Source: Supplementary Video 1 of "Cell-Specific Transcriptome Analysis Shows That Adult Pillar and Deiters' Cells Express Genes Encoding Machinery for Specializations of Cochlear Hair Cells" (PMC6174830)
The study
The authors dissociate the auditory sensory epithelium (organ of Corti) of adult mice with collagenase and gentle trituration, collect four cell types one by one (inner hair cells, outer hair cells, pillar cells, Deiters' cells) and compare their transcriptomes by RNA-seq.

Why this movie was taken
It illustrates the method for handling single cells, here with an isolated mouse outer hair cell (OHC). Cells lie in L-15 medium in a chamber on an inverted microscope. A glass pickup pipette, about 30 µm in diameter, is held on a micromanipulator and connected to a micrometer-driven syringe that can draw in or expel cells. Cells for RNA-seq came from CBA/J mice aged 28-35 days; the strain and age for this clip are not stated separately. Single greyscale panel, apparently transmitted light, with no fluorescent marker. No clock, labels or scale bar are visible in the supplied frames; frame interval is not given.

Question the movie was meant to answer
How do the pipette and the isolated cell move relative to each other during handling, and does the cell's appearance change?

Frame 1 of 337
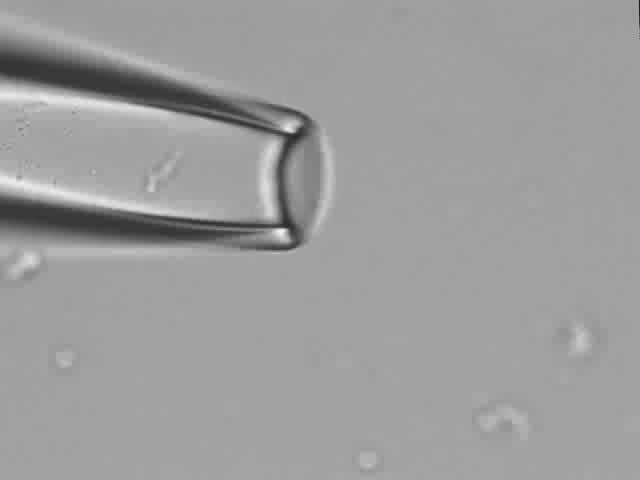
No outer hair cell can be identified yet. This cell is the cochlea's electromotile receptor: a cylinder with stereocilia on a cuticular plate at its apex and a nucleus and synapses near its base. In the organ of Corti, Deiters' cells hold its base, and its apex is locked into the reticular lamina. Bundle deflection gates mechanotransduction channels, and the resulting voltage change drives prestin in the lateral wall to shorten or lengthen the cell, amplifying sound-evoked vibration. Collagenase and trituration remove those attachments, so an isolated cell's shape depends on its own turgor and on the actin-rich cortical lattice and cisternae of its lateral wall (PMC6933316). The clip tests whether suction and expulsion can move such a cell intact, which matters because a swollen or leaking cell would compromise its RNA.

A slender rod lies obliquely within the outline of the pipette lumen, behind the mouth. Taking the mouth as roughly 30 µm, it is about 18 µm long, the length of a small outer hair cell, but it is under 4 µm wide, forked at one end and shows no nucleus or flat apex. It is therefore more probably debris. The rounded or irregular bodies outside are blurred, as expected if they lie on the chamber floor below the plane of focus, and are probably dissociation fragments.

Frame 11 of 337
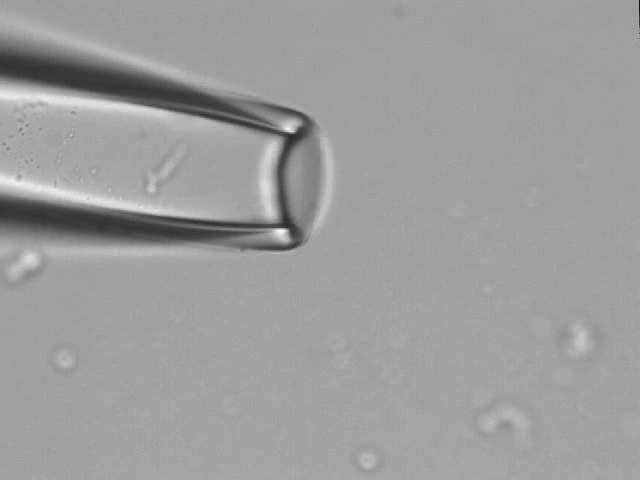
There is still no identifiable outer hair cell, and no change in the preparation to interpret. The rod keeps its length, tilt and thin outline, and the fragments outside and the glass keep their places. The slightly crisper edges come from the recording settling at its start, since the whole image sharpens together.

The interval appears to repeat one image, so stillness says nothing about flow, prestin activity or a cell's ability to hold its turgor. The rod's forked end and lack of a nucleus again argue for debris rather than a receptor cell. Whether it is stuck to the glass or lies free in the lumen would show only when medium flows past it or the pipette moves.

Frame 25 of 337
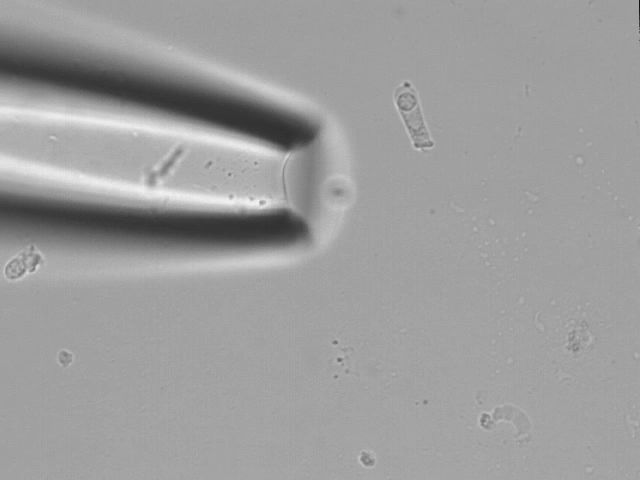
The outer hair cell now lies free in the medium just beyond the pipette mouth, and it looks intact. Its large round nucleus fills one end, the basal pole, and a flat, slightly flared edge at the other end fits the cuticular plate, perhaps with its bundle. The sides are straight, without blebs, and the nucleus has not drifted toward mid-cell, which suggests that turgor and the cortical lattice are holding; viability is not proven. Scaled to a 30 µm mouth, it is about 21 µm long including a small dark basal knob, which may be a torn nerve ending or Deiters' cell remnant. This is close to the 23-25 µm of outer hair cells in a middle turn of the mouse cochlea (PMC8252425).

Nothing cell-like was visible there earlier, although floor fragments of similar size showed even when blurred, so the cell has newly arrived. The pipette may have expelled it, but its passage is not seen and the recording jumps here, with a large change of focus. The floor fragments are now sharp while the rod is blurred, so the rod probably sits higher, on or inside the glass rather than on the floor.

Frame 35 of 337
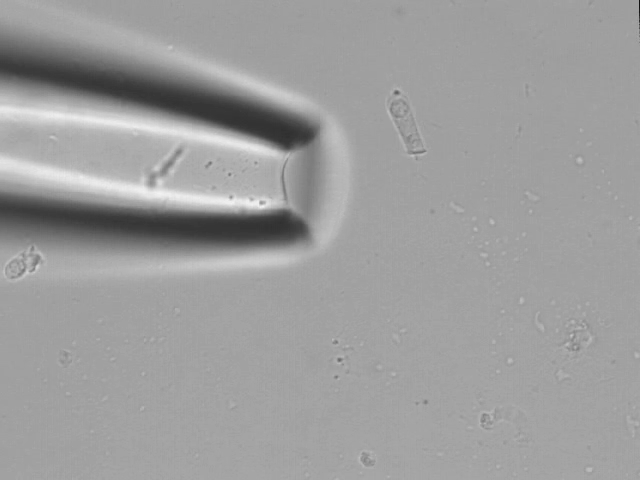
The outer hair cell shifts toward the pipette mouth by roughly 3-4 µm (on the 30 µm mouth scale), probably carried by gentle suction. The glass and floor fragments stay put, so the cell moved relative to both. The shift appears in one frame between two distinct images, and the earlier frames seem to repeat one image, so neither a prior rest nor the speed can be read. A rounded, out-of-focus body beside the mouth disappears in the same step, perhaps drawn in, though refocusing or a cut could also explain its loss.

Moving without bending, the cell keeps its length and nearly its tilt, as expected if it is loose from the floor and still stiffened by turgor and its cortical lattice. Its nucleus remains basal. A sharper apical edge, with a faint projection beyond it, strengthens the cuticular-plate reading and may show the hair bundle, but focus changed too. Inward movement gives no sign of continuing expulsion.

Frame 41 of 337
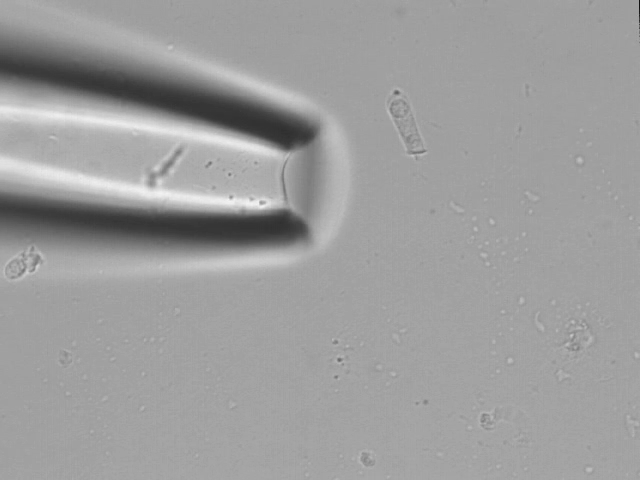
The outer hair cell shows no visible change after its inward shift. It keeps its place, length, straight sides, basal nucleus and flat apical edge, and the rod, specks and glass are equally unchanged. Even the background grain persists, so this is most likely one repeated image. It cannot show whether suction has stopped or the cell is still drifting.

The cell came through the displacement without visible blebbing or swelling, which fits turgor and the cortical lattice taking the handling without gross failure. These frames add no further time to that test, however, and a slow leak cannot be excluded.

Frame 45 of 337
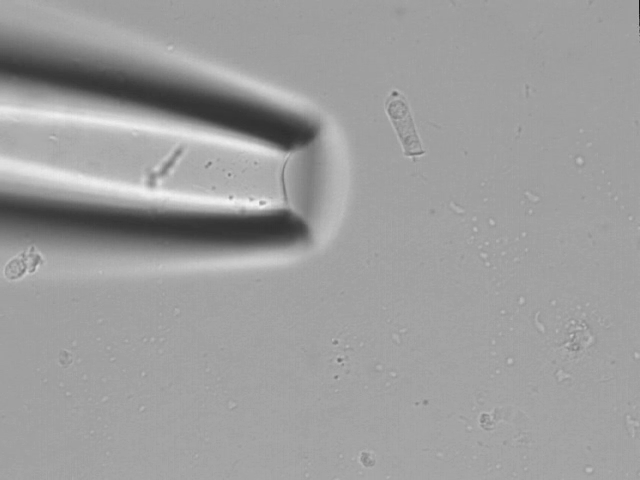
The outer hair cell is displaced inward again, by about 1 µm on the 30 µm mouth scale, while the floor fragments and the glass stay put. The direction, toward the axis of the mouth, fits continuing weak suction. New images appeared at frames 25 and 35 and now at 45, so the recording seems to hold each image for ten frames. The stop-and-go appearance therefore belongs to the recording, and the cell may be drifting continuously.

The cell moves as a unit, with base and apex shifting together and length and tilt essentially unchanged, so this is passive transport rather than electromotile shortening. The rod and specks within the pipette outline do not respond, which favours their being stuck to glass or floor, though suction this weak might not move them anyway.

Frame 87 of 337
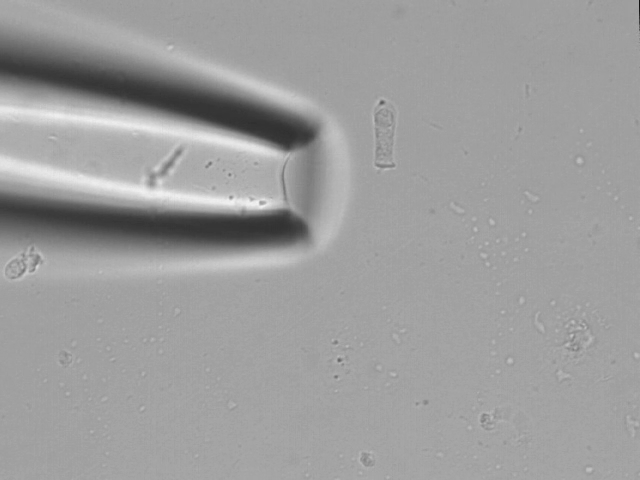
The outer hair cell is drawn toward the pipette, with its apex swinging in ahead of its base. Each new image shows it farther in: two small moves, a much larger one, then a smaller one. In total its apex shifts about 10 µm and its base about 5 µm (30 µm mouth scale), turning the cell by nearly 20°. The glass and floor fragments stay put, so repeated inward movement strengthens the suction reading and suggests one continuing approach of uneven speed. The apex may lead because it lies nearer the mouth's axis, where inflow should be stronger; weak sticking of the basal knob to the floor could also hold the base back.

The cell turns without bending, and its length, basal nucleus and flat apical edge persist, so it still behaves as a stiffened cylinder. Its cytoplasm looks grainier and its nuclear outline fainter, but rolling or a small change in height could explain this. The rod and specks remain still, further favouring their being stuck in place.

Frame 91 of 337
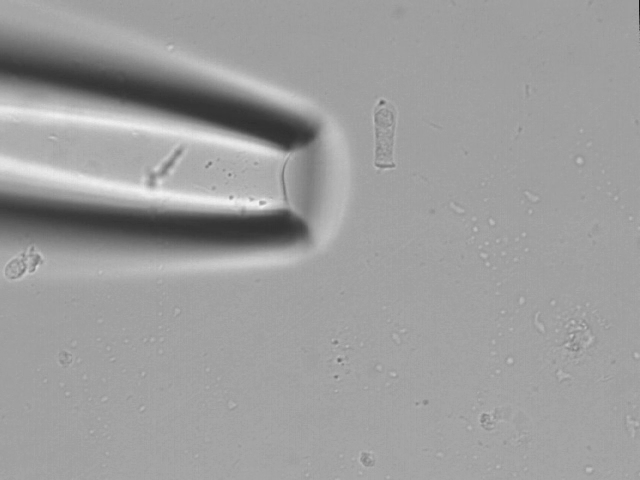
The outer hair cell shows no visible change since its last small inward move. It keeps the position and angle it had reached, with the glass and floor fragments equally still, and the interval falls within one ten-frame image hold. The stillness therefore does not show that suction has paused, nor whether the cell would swing back on an elastic tether at its basal knob.

Its length, straight sides, basal nucleus and flat apical edge are those seen just after the turn. The shape still fits retained turgor and cortical lattice, but no new time has been sampled, so delayed blebbing, swelling or a slow leak remains untested.

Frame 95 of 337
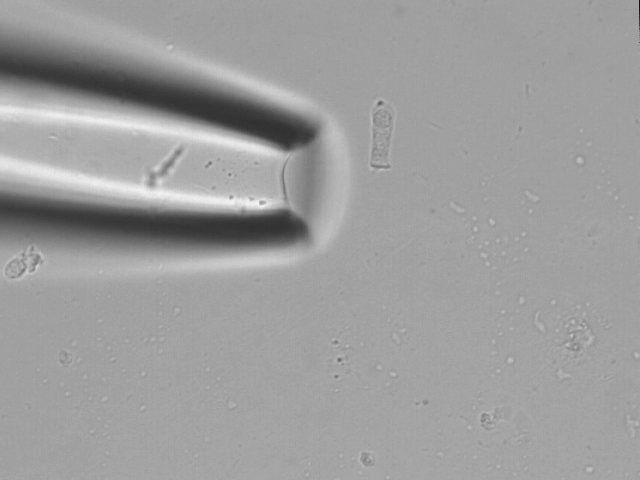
The outer hair cell moves inward again, still apex first. Its apex shifts by about 1.5 µm and its base by a little under 1 µm (30 µm mouth scale), adding 2-3° of rotation, while the glass and floor fragments stay put. This small turn again fits weak suction that is stronger nearer the mouth's axis. The base moves too, so any contact at the basal knob is not anchoring it firmly.

The whole displacement appears in the last frame, again ten frames after the previous new image. The cell has moved in every new image since it was first seen outside the mouth, so it is probably drifting more or less continuously.

Length and straight sides persist without blebs. The nucleus, fainter earlier, is somewhat more distinct at the base, which favours rolling or a change in height over nuclear deterioration.

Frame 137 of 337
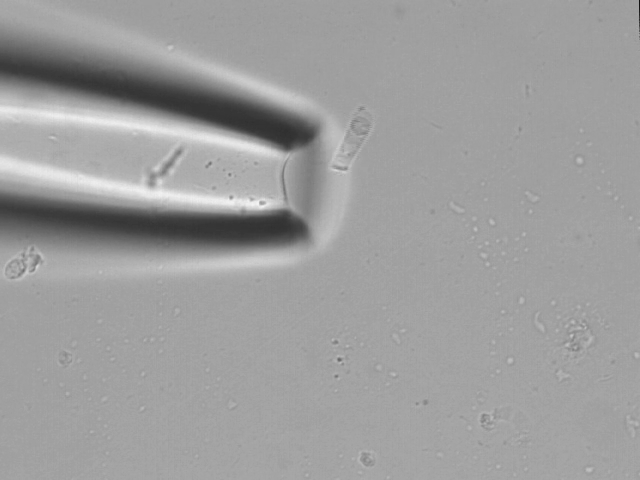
The outer hair cell is now being carried quickly toward the pipette, apex first. After creeping inward by a few micrometres and briefly straightening as its base caught up, its apex swings in by about 9 µm in the last step (30 µm mouth scale), while its base moves much less. The net turn is nearly 20°. With the glass and floor fragments still, this is passive transport in flow. Stronger suction or the steeper inflow near the mouth, perhaps with drag at the base, could explain the acceleration.

The apex overlaps the rim's blurred halo, but the cell has not clearly entered. It stays straight and close to its earlier length, with its nucleus basal and apical edge flat, so turgor and the cortical lattice still resist bending. Its newly serrated sides are probably video combing from rapid motion, not membrane blebbing; the knob's faintness may be too. The step timing again fits repeated images every ten frames or so.

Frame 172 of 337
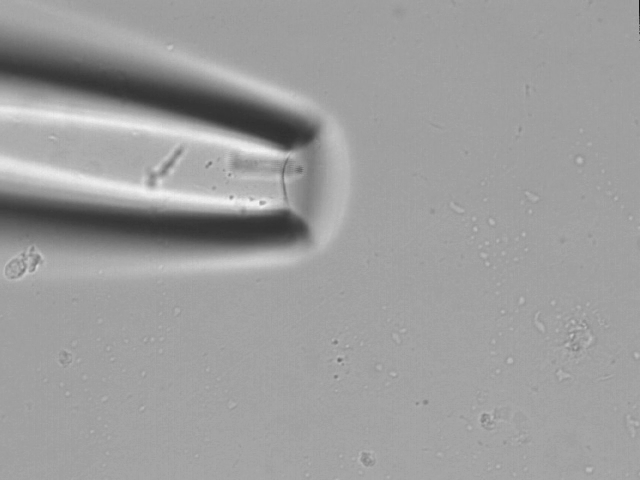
The outer hair cell is now drawn into the pipette apex first, and its long axis turns by roughly 70° to lie almost along the lumen. It swings inward in two steps with the base trailing near the rim, then makes one large jump that carries the apex well behind the mouth. The glass and floor fragments stay still, so suction is moving the cell. Converging inflow, faster nearer the opening, would pull the leading apex ahead and align a stiff cylinder this way.

The cell enters without visible folding, and its length is about the same within the blur, consistent with turgor and the cortical lattice still resisting bending. In the two steps at the rim its nucleus is plainly still basal, but the dark basal knob is not resolved. A dark knob is seen again at the trailing end, just at the mouth, so it is probably still attached and had been hidden by rolling or defocus. The nucleus is no longer clear in the last image, where motion combing and defocus behind the glass could hide it. The rod and specks do not move even though inflow is now strong enough to carry the cell in, so they are stuck to a surface, most probably the glass, rather than free in the lumen.

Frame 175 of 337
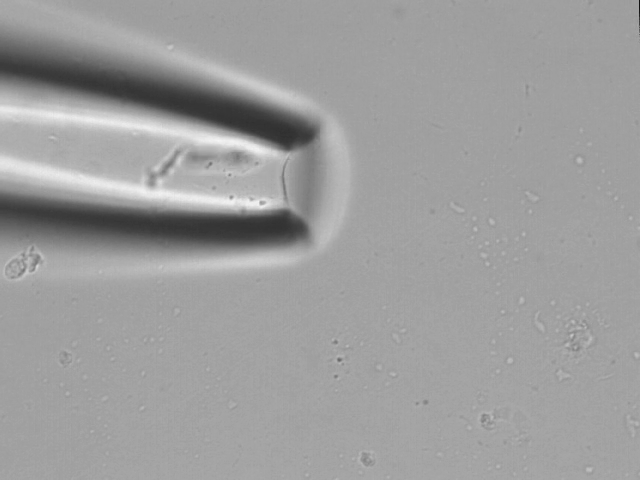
The outer hair cell is now wholly inside the pipette, apex leading and base well behind the mouth. After an unchanged image, it advances about 12-13 µm (30 µm mouth scale) in the last step, while the glass and floor fragments stay still, so suction is still the likely driver. It remains nearly aligned with the lumen, as a stiff cylinder carried along a narrow channel would be.

The cell is still roughly 21 µm long and shows no obvious fold or balloon, consistent with turgor and the cortical lattice surviving entry. A darker patch has reappeared toward the tapered base and is probably the nucleus, still basal. The serrated sides have gone, supporting motion combing over blebbing and suggesting the cell was moving slowly, or not at all, at this instant. The cell is blurred while the specks over it stay sharp, so it has probably been lifted above the floor; that blur could hide fine membrane damage.

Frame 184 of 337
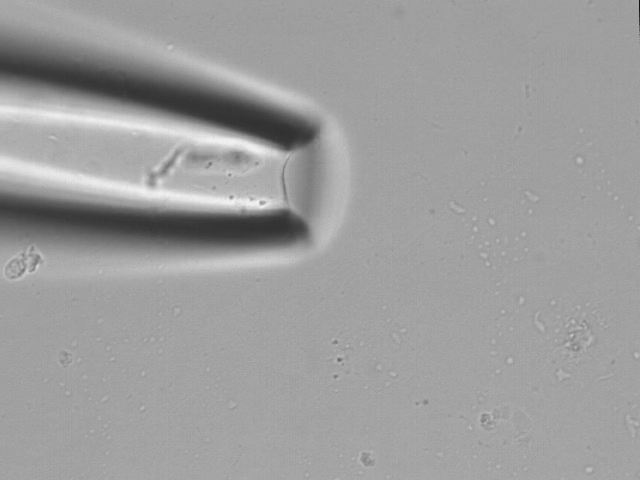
The outer hair cell shows no visible change inside the pipette. It keeps its place behind the mouth, its alignment with the lumen and its length of about 21 µm, with the probable nucleus still toward the tapered base. No bulge, fold or bleb is visible after entry.

This adds no evidence that suction has stopped. The cell jumped to this position in the last step I described, and the interval falls within the ten-frame hold of that image. The shape therefore still fits turgor and the cortical lattice having survived entry, but the stillness cannot be read as a test over time, and a slow leak or defocused membrane damage remains possible. A later shift of the cell against the fixed specks would show whether flow continues or reverses.

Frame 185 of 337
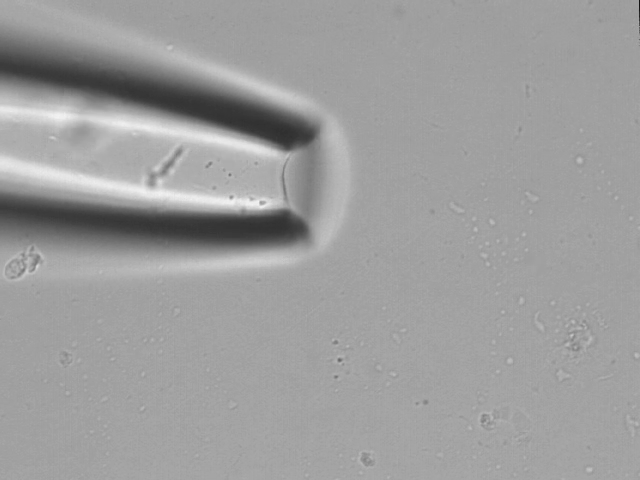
Suction has carried the outer hair cell farther up the pipette, so inward flow continued or resumed after the last image. The cell's outline vanishes from behind the mouth, and a much fainter dark patch with a pale margin appears deeper in the lumen, along the same wall. The cell has advanced about 45 µm if the patch is the whole blurred cell, or about 50 µm if its darkest part is the nuclear end (30 µm mouth scale). This single step after an unchanged image again fits repeated images, so speed cannot be read from it.

The stronger blur probably means the cell has risen farther above the focal plane as it moves up a tilted pipette. The patch is compact and seems to lie obliquely across the lumen rather than along it, so the cell may have begun to turn or tip, but the blur is too strong to tell apex from base. Its length, membrane and viability can no longer be judged. The rod and specks remain where they were, unmoved by a flow that carried the cell past them, which further supports their being stuck to the glass.

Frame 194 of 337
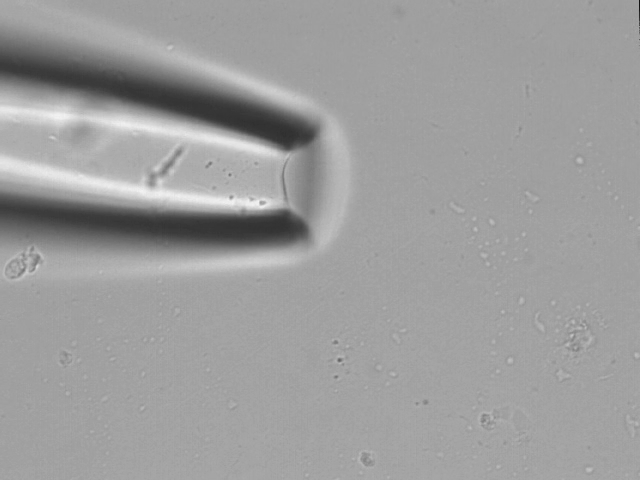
The outer hair cell shows no visible change: the faint patch taken to be the cell stays at the same depth in the pipette, beside the same wall and equally blurred. The interval falls within one ten-frame image hold, so it does not show whether suction has stopped, continues or has reversed.

The patch's identity still rests on a single jump from the cell's last clear position. With no outline or apical edge resolved, shape can no longer report on turgor or the cortical lattice, and swelling or a leak at this depth would go unseen. If the operator reverses the syringe, a patch that moves back toward the mouth and sharpens into a cylinder with a basal nucleus would confirm that it is the cell and show whether it kept its form.

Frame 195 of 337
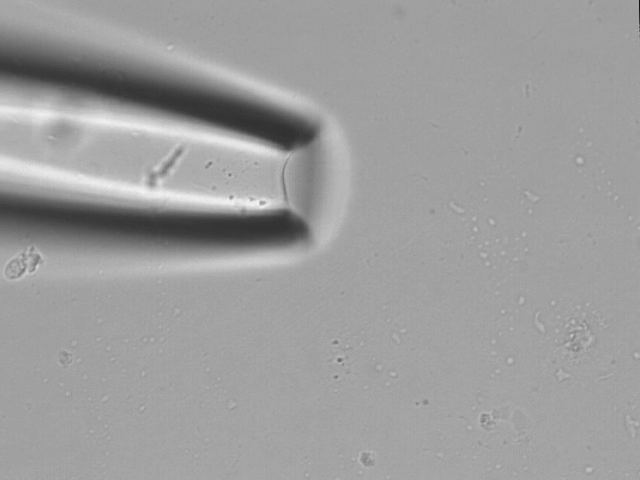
Suction, or flow persisting after it, is still carrying the outer hair cell up the pipette, but in a much smaller step. The faint patch taken to be the cell moves about 7 µm farther from the mouth (30 µm mouth scale), against roughly 45-50 µm in the previous step. The new position appears ten frames after that jump, matching the image hold; if real time between images is also equal, the cell has slowed several-fold. The operator has probably eased the syringe, and the widening lumen would slow the flow further. This step gives no sign of expulsion.

The rod and specks stay put while the patch moves past, so the patch is something suspended in the lumen, which strengthens its identity as the cell. It now looks slightly rounder and more compact. A change in tilt or height could explain this at such defocus, so it is not evidence of swelling, and membrane integrity remains unreadable.

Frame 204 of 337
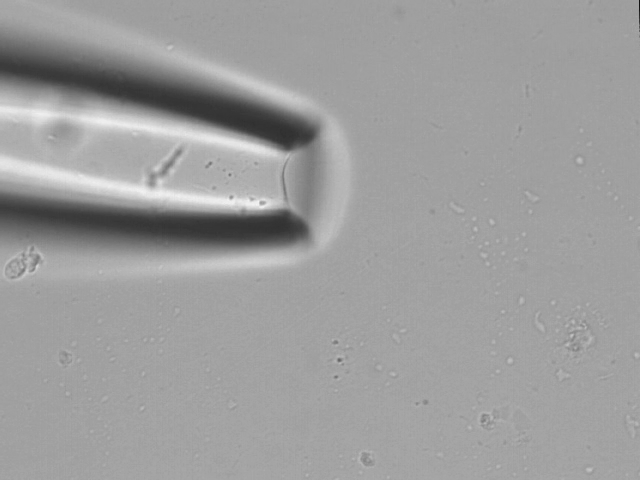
The outer hair cell shows no visible change inside the pipette. The faint patch taken to be the cell keeps its place, depth and blur throughout, and the rod, specks and glass are equally fixed.

The whole interval falls within one ten-frame image hold, so it adds no measurement of flow. The last real step was the advance of about 7 µm; whether the cell has since stopped, crept on or started back cannot be read here. The slowing already seen would fit an operator easing the syringe, because a cell this small follows the fluid without coasting, but a full stop is not shown.

With the cell's outline still unresolved, the roundness of the patch cannot be read as swelling, and turgor and membrane integrity remain untested.

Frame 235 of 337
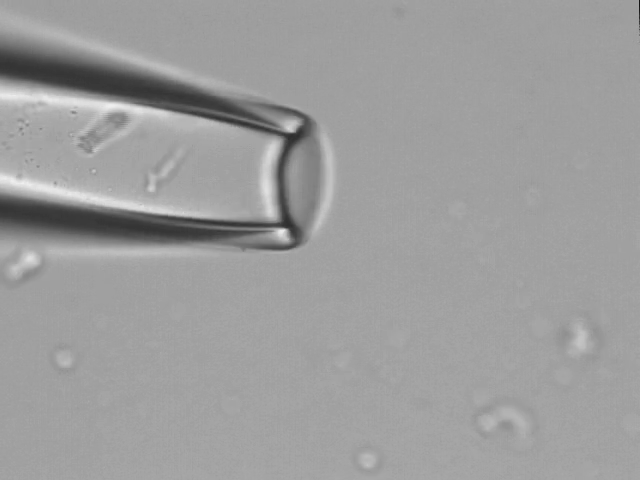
The outer hair cell re-emerges inside the pipette as a straight cylinder about 20 µm long (30 µm mouth scale), so suction has neither folded nor ballooned it. Upward refocusing, in two steps, restores its outline; the cell itself has not recovered. The first step shows it blurred and already oblique to the lumen. In the second it is clearer, about 45° oblique, with its squarer end deeper in the lumen and a rounded dark patch in the end nearer the mouth, fitting an apex that still leads inward and a basal nucleus. The shape supports surviving turgor and cortical lattice, but a slow leak remains possible.

Inward transport has reversed. Between the two images the cell shifts roughly 9-10 µm toward the mouth while the rod stays put, and its serrated edges in both are offset in the opposite sense from those during entry, as expected of motion toward the mouth. Gentle expulsion is the likely cause, though settling down a tilted lumen could contribute.

The rod is sharpest when the floor fragments are blurred, and different specks come into focus higher up the lumen, so rod and specks probably cling to the sloping pipette wall. Their stillness shows that the cell, not the glass, is moving.

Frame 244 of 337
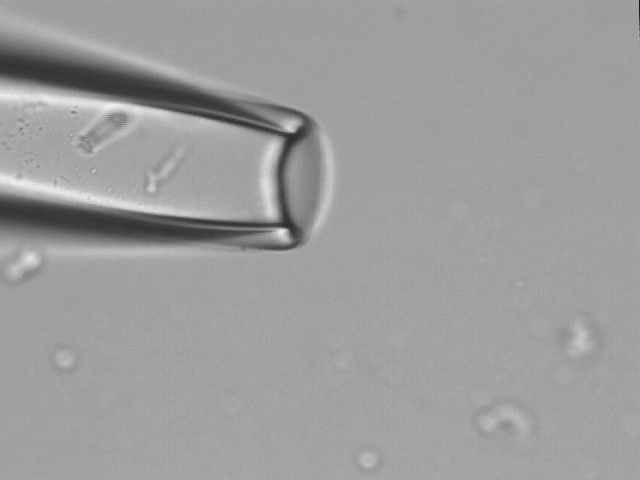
The outer hair cell shows no visible change: it stays at the same depth in the pipette, oblique to the lumen and about 20 µm long (30 µm mouth scale), with the rod and wall specks also fixed. The serration at its ends persists although the cell is not moving. If that serration is motion combing, fresh images of a resting cell should have lost it, so this is most likely one held image. The stillness therefore shows neither that flow has stopped nor that its reversal has continued.

A rounded dark patch in the end nearer the mouth fits a nucleus still seated at the base, opposite the squarer end deeper in the lumen. This modestly supports the reading that the apex still leads inward, so expulsion would probably bring the base out first. The straight sides still fit retained turgor and cortical lattice, but this interval adds no test of slow leakage.

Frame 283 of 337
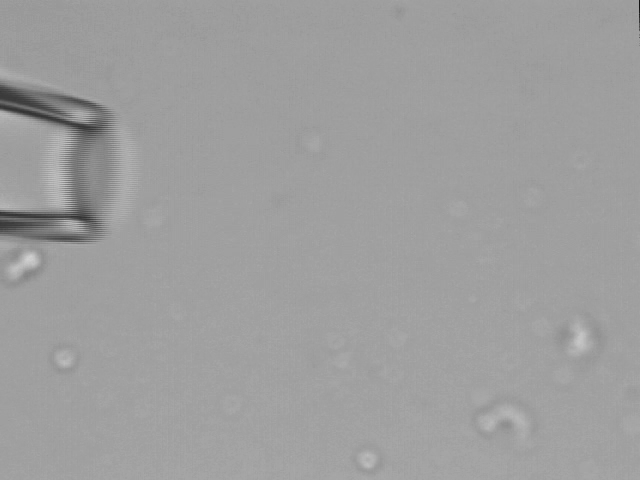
The outer hair cell is probably being carried away inside the withdrawing pipette, which would separate it from the debris before collection or release. It first keeps the same place and serrated ends, consistent with a held image. By the latest frame the mouth has retreated about 60-65 µm (30 µm mouth scale), mostly along its own axis, while the floor fragments stay put, so the manipulator moved the glass. The cell lay deeper than the stretch of lumen still visible, so it would be out of view if it moved with the pipette. No cell-like body remains in its old place or outside the mouth. Because the cell was last seen moving toward the mouth and the real time between these images is unknown, expulsion beyond the field or focus is not excluded.

The rod is not left on the floor either, which strongly supports its clinging to the pipette wall. Rigid glass now shows the same serrated edges, so motion combing, not membrane damage, best explains the cell's earlier serration. Its present shape, turgor and membrane integrity cannot be assessed.

